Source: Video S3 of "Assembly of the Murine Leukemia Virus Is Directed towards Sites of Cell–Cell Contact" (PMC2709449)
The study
The authors use spinning disc confocal imaging of living cells in 3D over time to follow single particles of a model retrovirus, murine leukemia virus (MLV), in cells that make virus and are cultured with uninfected target cells.

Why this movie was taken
It is used to mark and count individual new particles in a coculture. A HEK293 cell transfected to produce MLV carries Gag-YFP (red; diffuse Gag and virus particles) and dynamin2-CFP (green). It touches an uninfected rat XC target cell expressing the virus receptor mCAT1-CFP (also green, so the two green markers are not separable by colour). The authors use strong CFP accumulation to define cell-cell contact. Left panel: red only; right panel: red and green merged. Numbered blue/white crosses are the authors' marks where a particle started to assemble. Z-stacks are merged into one image per time point; about 157 time points, probably about 60 s apart (stated for a closer view of the same contact). The last frame is an overlay of all frames, so its clock is not a time. No scale bar.

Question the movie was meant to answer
Where on the producer cell do new virus particles start to form?

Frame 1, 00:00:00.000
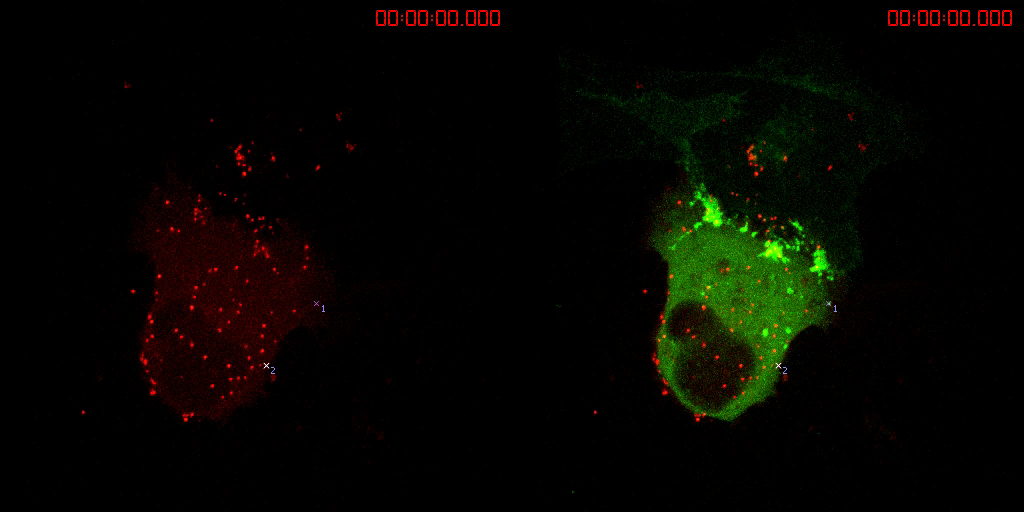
The producer HEK293 cell is already making MLV and is joined to an XC target cell through an established contact. Gag is made in the cytosol and, as known from other work, binds the inner plasma membrane through its myristoylated matrix domain, multimerises by the thousand and buds with ESCRT help. A new particle should therefore appear as a Gag-YFP spot that brightens in place above the diffuse pool.

Dynamin2-CFP fills the producer's cytoplasm and leaves a dark, two-lobed area, probably the nucleus; spots over it probably sit on the surface above or below, since the stack is projected. mCAT1-CFP faintly outlines the target cell. Intense CFP patches line the interface, probably mCAT1 gathered by viral Env on the producer, although dynamin2 could contribute.

Gag spots already lie along the interface, across the producer's body and along its rear edge. Others lie over the target cell, including a cluster well beyond the interface, probably transferred virus. A single frame cannot tell whether spots at the contact formed there or moved there, so the authors score only new assembly. Their first two marks lie on the producer's margin outside the strong CFP patches, 1 nearer the contact and 2 farther away. Two events cannot yet reveal a bias.

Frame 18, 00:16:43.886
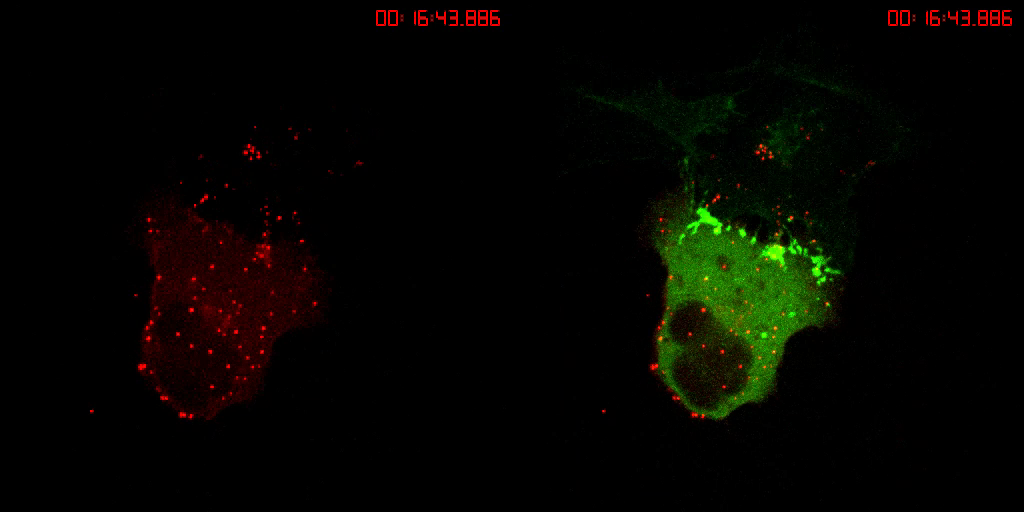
The producer already starts most new particles at the contact. Between 2 and 16 minutes the authors mark twelve starts. Eight lie on or beside the strong CFP patches or the interface between them, including two nearly overlapping at about 8 minutes. One lies on the thin beaded strand toward the target, and three lie on the free flank and rear. The free surface is therefore competent but less used, although twelve events are few.

Free-surface assembly goes forward in place. The Gag-YFP spot at mark 1's site brightens about threefold within ten minutes and hardly moves, as expected if Gag multimerises there rather than arriving as a finished particle. At the contact, nearly all Gag spots that move go outward, toward the target, probably carried along membrane in the gap.

The contact persists but is remodelled: one CFP patch flattens, another spreads into finger-like extensions, and thin strands still bridge the gaps. This probably reflects membrane and actin movement while Env–receptor binding holds the cells together.

Many older Gag spots over the producer's nucleus barely move, suggesting retained particles; MLV is known to stay attached to producer cells through heparan sulfate (PMC3479854). On the target, the Gag cluster becomes more compact, perhaps endocytosed virus.

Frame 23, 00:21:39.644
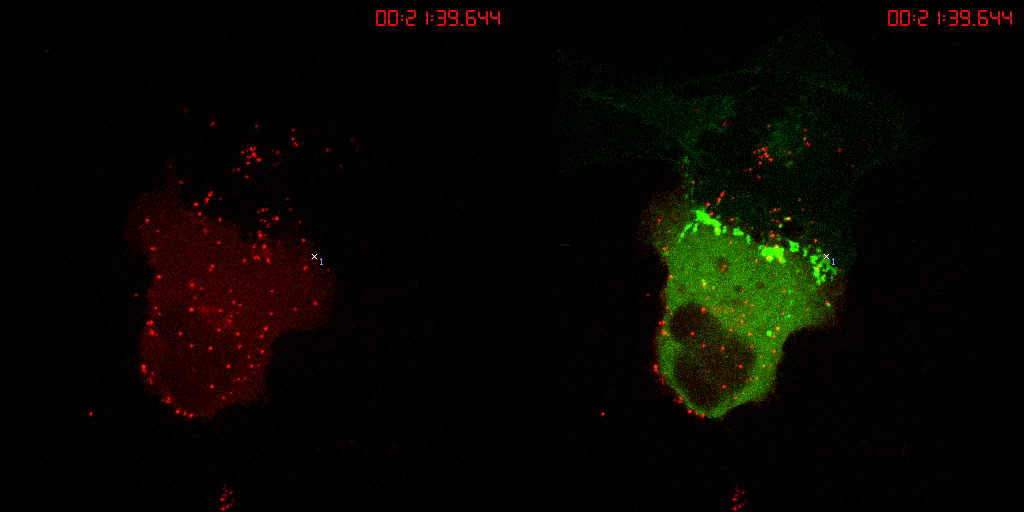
The producer continues to favour the contact for new assembly. Over these five minutes the authors mark six starts, all on or immediately beside strong CFP patches: one on the beaded-strand patch and one on the middle patch at about 18 minutes, a second on the beaded-strand patch at about 20 minutes, and three at the mark 1 end. None lies on the rear or free body, although diffuse Gag-YFP still fills the cell. Gag supply alone therefore probably does not set the site; something at the contact membrane may promote nucleation. Receptor-clustered Env is a candidate, since its cytoplasmic tail could help recruit Gag, but this movie does not test that. Six events remain a small sample, and older spots near several marks make individual growth hard to follow.

The contact holds while its CFP patches keep changing shape, and the producer's thin, Gag-containing margins spread slightly at both ends of it. The Gag cluster on the target loosens again, so its earlier compaction was not a lasting step.

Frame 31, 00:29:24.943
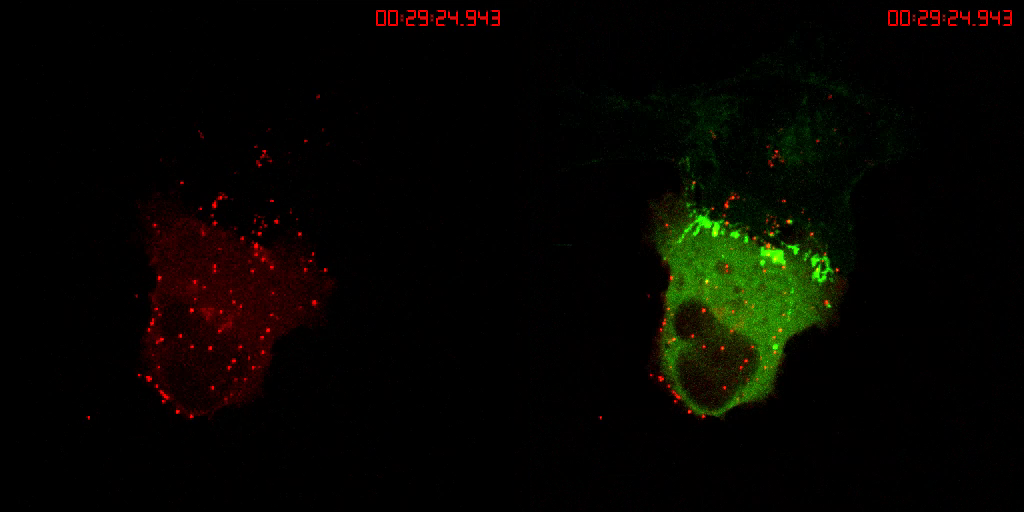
The producer is still starting most of its new particles at the contact, but its free surface remains able to assemble virus. Of five new starts, one, at about 24.5 minutes, lies on the free flank near the nucleus. The other four follow the interface: the middle patch at about 23.5 minutes, beside the beaded-strand patch at about 26.5, between these two patches at about 27.5, and on the beaded-strand patch at about 28.5. The contact is therefore a preferred site, not an exclusive one, and assembly there is not limited to its strongest CFP. Gag evidently can nucleate where no target cell touches the producer, so the contact probably raises the chance of nucleation.

The interface stays in place while its finger-like CFP patch draws into a more compact clump, probably as the underlying membrane rearranges. At the opposite end, the producer's thin Gag-containing margin pulls back slightly, reversing its earlier spread.

On the target, the Gag cluster now has fewer visible spots. Its particles may have dispersed or left the imaged depth; loss of Gag-YFP by uncoating or degradation cannot be inferred.

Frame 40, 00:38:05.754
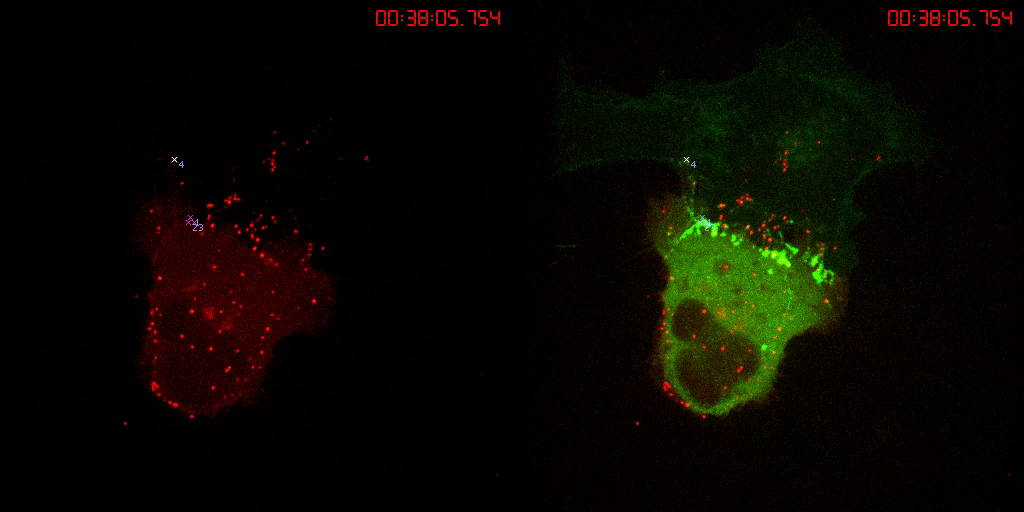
The producer starts nine particles in these nine minutes, all at the contact or its bridges. Six lie on the beaded-strand patch: two at about 30 minutes, one at 36 and three nearly overlapping at 38. Two, at about 33 and 34 minutes, lie on the patch at the mark 1 end. Repeated starts suggest lasting hotspots, perhaps where Env stays clustered. Mark 4 differs: it lies where a thin, beaded CFP strand meets the target's edge, outside strong CFP. New Gag assembly there would need producer membrane, so a fine extension probably reaches that far; no distinct Gag spot is resolvable under the mark yet. No start is marked on the free surface.

Behind the producer, a row of Gag spots bunches up by about 32 minutes while a detached particle shifts toward the cell, perhaps because both are attached to a retracting, unlabelled fibre. At the contact, the compact middle CFP patch spreads out again, and the producer's margin broadens at the beaded-strand end.

The target's Gag cluster persists and becomes more linear, so its earlier loss of visible spots did not mean it had dispersed.

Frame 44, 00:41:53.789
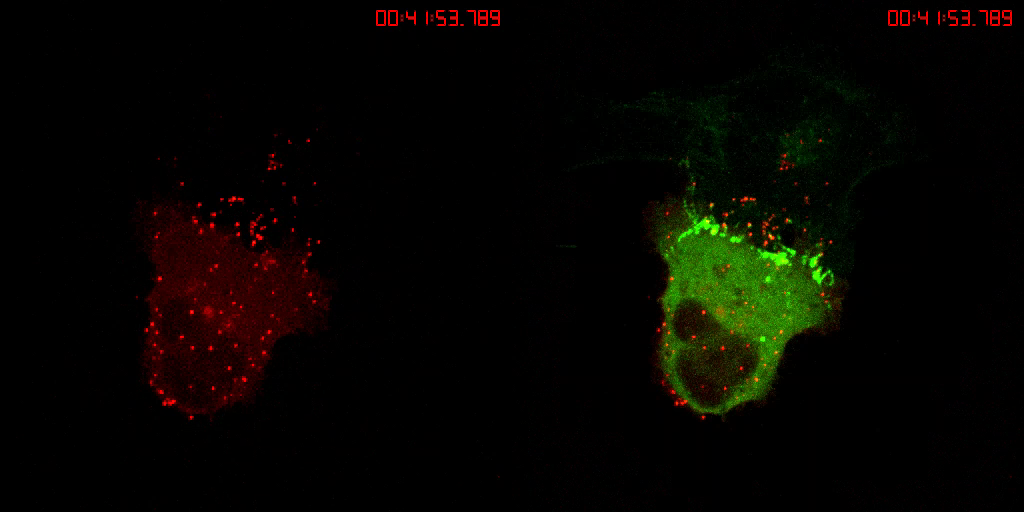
The producer again assembles virus on both kinds of surface, but repeat starts cluster at the contact. At about 39 minutes the authors mark one start at the rear margin and one over the edge of the nuclear area, showing that membrane far from the target can still nucleate Gag. Within the next two minutes, three more starts fall at the edge of the middle CFP patch, two nearly overlapping. This fits a local hotspot, though the frames cannot show whether Env causes it.

Mark 4's site, on the beaded strand, now gains a faint Gag-YFP spot that stays in place. This supports assembly there, on a fine producer extension, although a single faint spot is early evidence.

Beside the middle patch, older Gag spots line up toward the target by about 41 minutes, perhaps along a membrane bridge; the few that can be followed shift toward the target. The target's Gag cluster becomes compact again.

The detached particle behind the producer now moves away and is lost by the end, which weakens the retracting-fibre explanation. The CFP patches largely hold their positions. The target's outline dims abruptly together with the background, so this does not indicate receptor loss.

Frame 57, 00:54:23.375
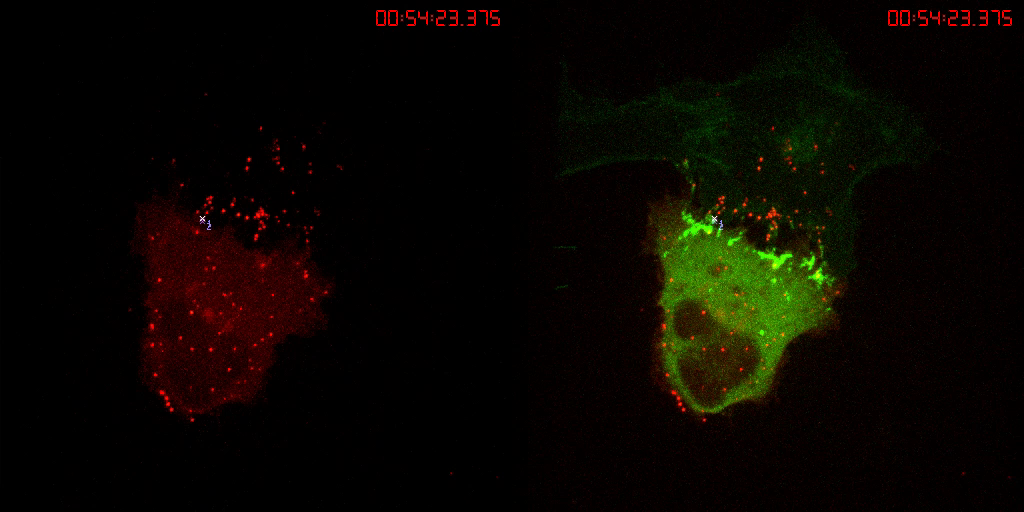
The producer is again starting particles only at the contact. The authors mark one start at the edge of the middle CFP patch at about 44 minutes, one on the beaded-strand patch at about 50.5 minutes, and two overlapping starts on that same patch at about 54 minutes. These repeat starts support lasting hotspots. The patches themselves keep changing from loops and clumps into branched fingers, so a hotspot can outlast any one membrane shape.

New virus also leaves these hotspots for the target. A spot at a start site marked on the beaded-strand patch at about 30 minutes has reached full brightness, and by about 49 minutes it is off the patch and moving through the gap. Nearly all Gag spots that move here go the same way. Beyond the middle patch, older spots gather into a compact group at the target side by about 52 minutes, as expected from transport along bridges. Gag spots also appear over more of the target from about 48 minutes.

At mark 4's site the Gag spot has brightened in place, confirming assembly out on the strand. At the producer's rear, bunched spots spread into a row. The target's outline brightens and dims with the background, so these changes are not receptor loss.

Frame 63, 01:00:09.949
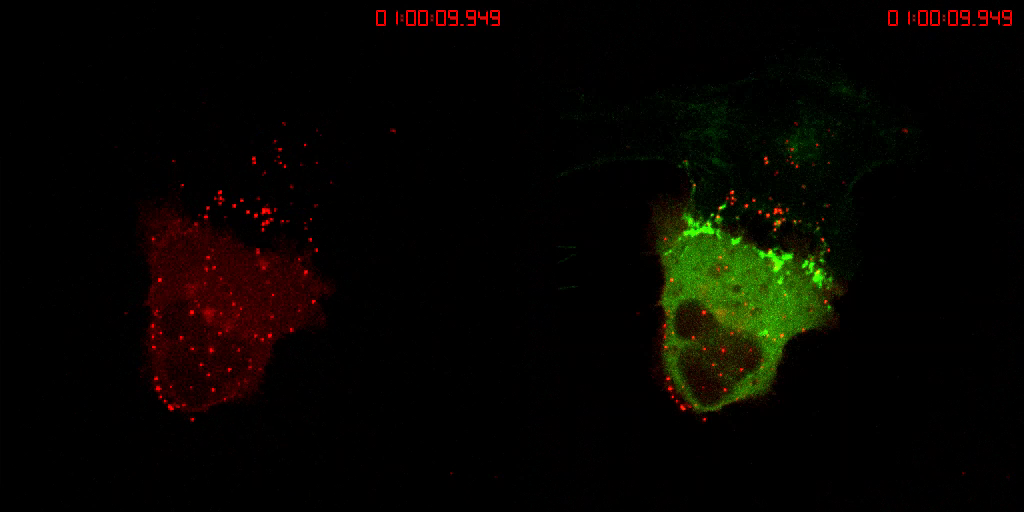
The producer keeps returning to the middle contact patch to start virus, while its free membrane stays competent. The authors mark starts on that patch's edge at about 55 and 56 minutes, extending the hotspot there, then one near the rear margin at about 58 minutes. A fourth, at about 59 minutes, lies in the gap between the cells, near the Gag spots but outside strong CFP. Like the earlier mark 4, it probably reflects a thin producer extension too faint to resolve, although a spot on a bridge that arrived already formed is hard to exclude.

Gag spots form a column from the middle patch to the target-side group at about 56–57 minutes, and most of it is gone by 60 minutes while the group persists. Particles are moving along a bridge from producer to target: every spot in the gap that shifts measurably in these minutes goes toward the target.

On the target, one Gag spot, apparently the same particle, moves outward toward the far edge after about 57 minutes. It could be carried on the surface or in an endosome. The rear spots bunch again, so their spreading was reversible.

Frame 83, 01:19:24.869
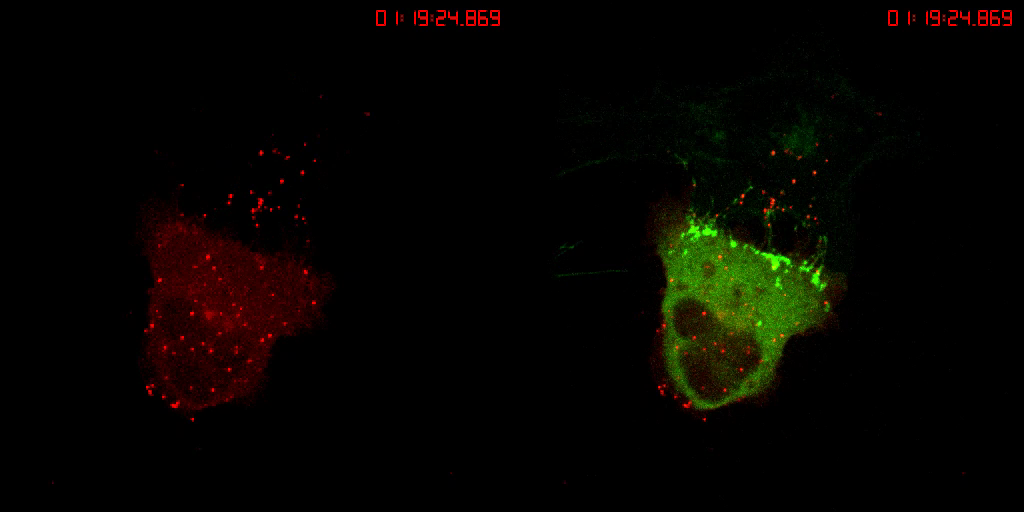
The producer still starts particles at the contact, and the links between the cells grow more conspicuous. Five starts are marked: two at the middle patch at about 66 minutes, two on the beaded-strand patch at about 70 and 71 minutes, and one on the thin strand beyond it at about 72.5 minutes. None lies on the free surface, but five events are too few for a rate. The spot marked in the gap at 59 minutes brightens more than twofold before it moves to the target, which supports assembly on a producer extension.

The producer is also contracting. Its contact margin draws back while the rear moves inward, and by 80 minutes its projected footprint is about a sixth smaller, so a gap opens that thin strands must span. From about 63 minutes a CFP strand is clear between the middle patch and the target-side Gag group, with Gag spots on it by 70–73 minutes; mCAT1 bound to Env could make it visible. A second strand reaches up from the beaded-strand end at about 67 minutes, then loses its visible link to the patch.

Behind the producer, some Gag spots sit apart from the margin, probably released virus held on fibres. On the free flank side, a thin CFP-positive process from another cell lengthens toward the producer.

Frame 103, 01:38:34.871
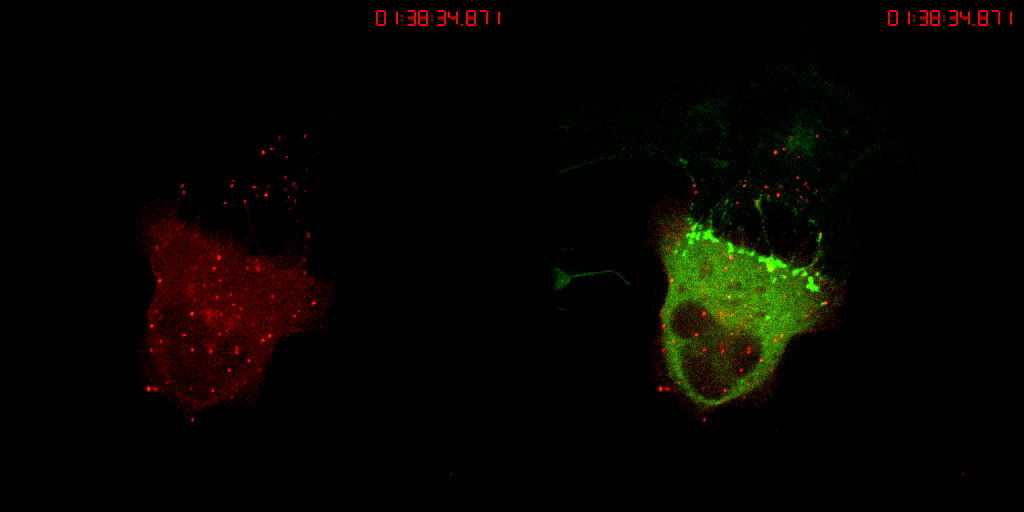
The two cells stay linked, and their bridges are remodelled while virus moves on toward the target. From about 80 to 89 minutes the compact Gag group at the target end of the middle bridge breaks up and its spots spread along the target's near edge, although not every route is resolved. Most other spots that can be followed across the gap still travel from producer to target. The bridge itself bends but persists.

As the producer's margin keeps drawing back, short Gag-YFP spikes continuous with its diffuse pool appear in the gap by about 90 minutes, probably membrane left behind as thin extensions. By 98 minutes the middle bridge and the strand at the mark 1 end carry a faint, almost continuous Gag-YFP line. The brighter CFP patches show no matching Gag signal, so bleed-through seems unlikely. The line could be Gag inside a producer extension, or unresolved particles on the outside of a target filopodium, where MLV has been seen in other cocultures (PMC3479854).

No new assembly is marked in this interval. At the producer's rear, one Gag cluster is lost between about 86 and 89 minutes, while the neighbouring one persists, probably through detachment. The process of the second CFP-positive cell bends its tip without reaching the producer.

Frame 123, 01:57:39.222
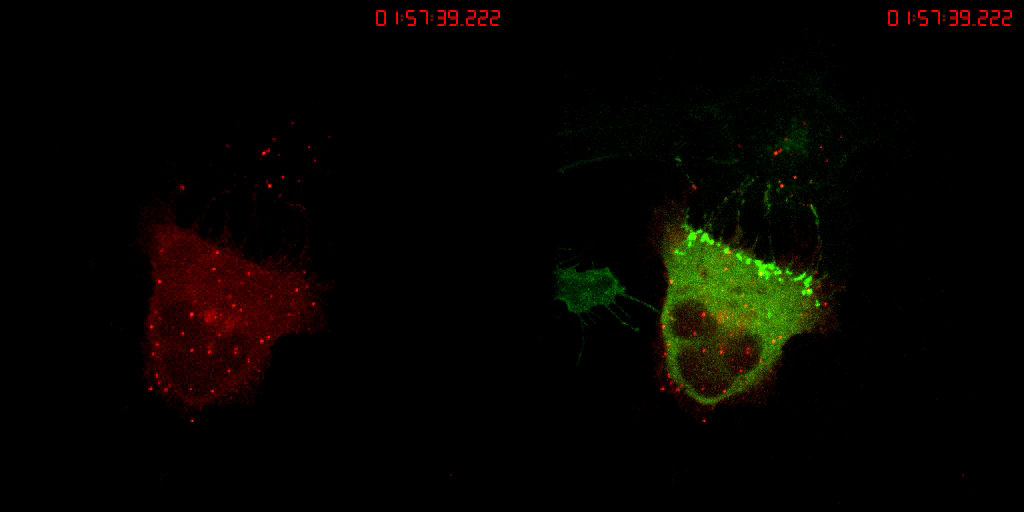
The producer keeps contracting away from its first target while a second CFP-positive cell approaches. Its contact margin recedes further, so the gap widens and several roughly parallel strands now span it. The curved middle bridge has straightened since about 108 minutes, probably under the resulting tension. The Gag-YFP spikes, continuous with the producer's diffuse pool, reach farther into the gap by about 115 minutes. They probably are producer extensions left or stretched by the receding margin and would account for some of the faint Gag lines, without excluding target filopodia alongside them.

The second cell, probably another target, extends toward the producer's free flank. Its thin process gives way to a broad front by about 103 minutes, which then sends out several filopodia. By 117 minutes one seems to touch the producer beside the nucleus, though the projection could hide a height difference. No strong CFP patch has formed there, so if they do touch, receptor clustering is still undetectable.

Fewer Gag spots remain along the target's near edge; dispersal, loss of focus, bleaching and uncoating cannot be separated. The rear Gag cluster spreads along the margin again. No new assembly is marked here.

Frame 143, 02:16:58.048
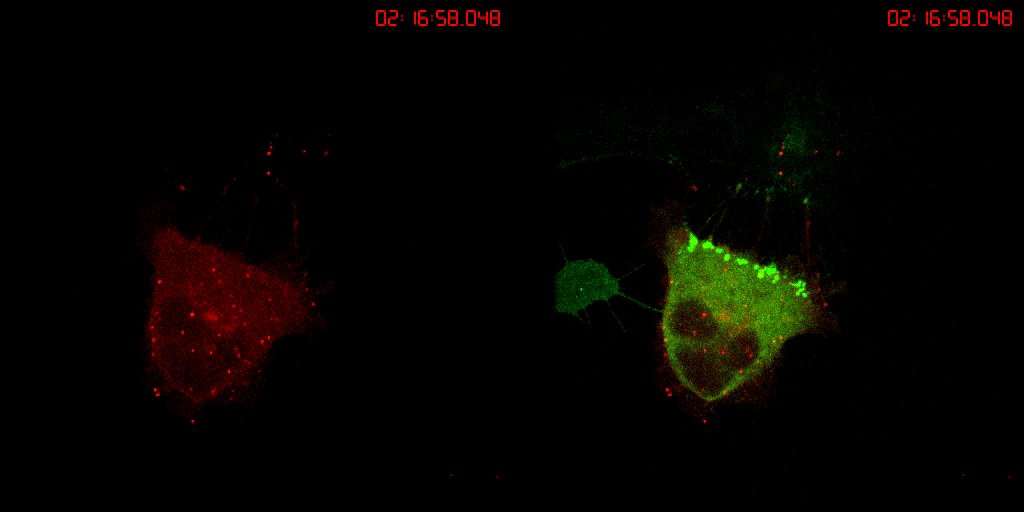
The bridges between producer and target change composition as the producer's margin recedes further: receptor-rich membrane leaves the gap while Gag-containing strands remain. The bridge at the interface end farthest from the second CFP-positive cell shows this best. Its CFP shortens to a spot at the target end by about 130 minutes, and a straight Gag-YFP line occupies its span by 134–137 minutes. Thinner Gag lines on neighbouring strands also end near CFP spots at the target's edge. This favours thin producer extensions, drawn out by the cell's contraction and held by receptor at their tips, perhaps as target filopodia retract, although mCAT1 could instead have been cleared from a persisting bridge.

The main CFP patches condense from fingers into rounder clumps but stay at the margin and draw back with it.

The second cell extends and withdraws filopodia toward the producer's flank, while one reaches the margin near the established contact at about 123 minutes and, apart from a brief shortening near 129 minutes, is kept. No strong CFP patch forms, so most look like probes and one like a tentative attachment. Few Gag spots remain over the first target, and no new assembly is marked.

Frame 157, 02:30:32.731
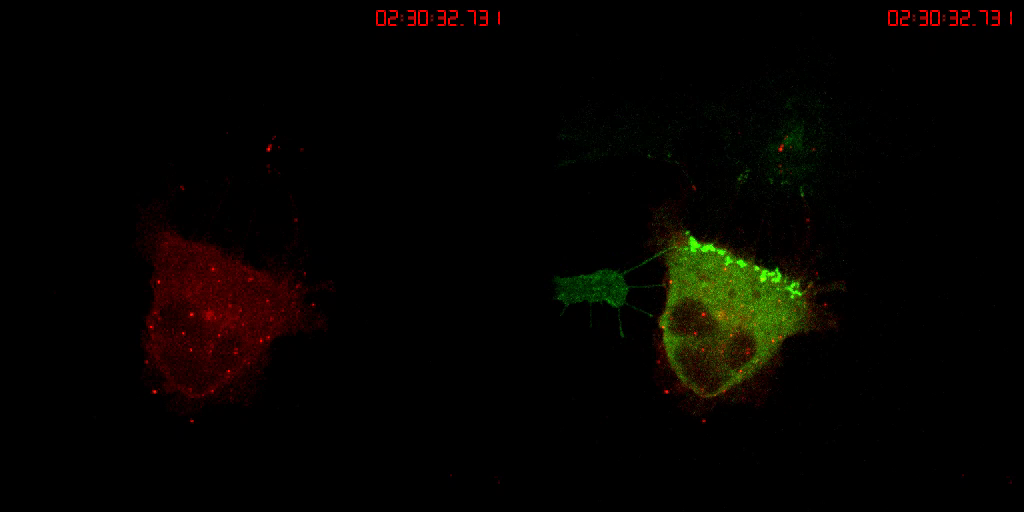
The second CFP-positive cell strengthens its link with the producer. The filopodium already reaching the producer's shoulder extends farther over it after about 142 minutes and thickens and straightens by about 149 minutes, ending near the established contact, while two others reach toward the flank by 150 minutes. The cell body narrows along the same axis, suggesting that the filopodia have attached and bear tension. No separate strong CFP patch forms at the flank.

The first target is meanwhile losing its bridges. The CFP spots along its edge fade or gather away from the gap, and the Gag-YFP line on the farthest bridge becomes faint, beaded and bowed, probably as tension drops. The main CFP patches remain on the producer's margin, so they do not depend on these long bridges.

The producer has contracted throughout and now covers about a third less area than at the start, probably by rounding up, although height is not visible here. At its opposite margin, a short process carrying both Gag and CFP persists while the margin beside it recedes, probably a protrusion left attached. No new assembly is marked, despite persistent diffuse Gag.

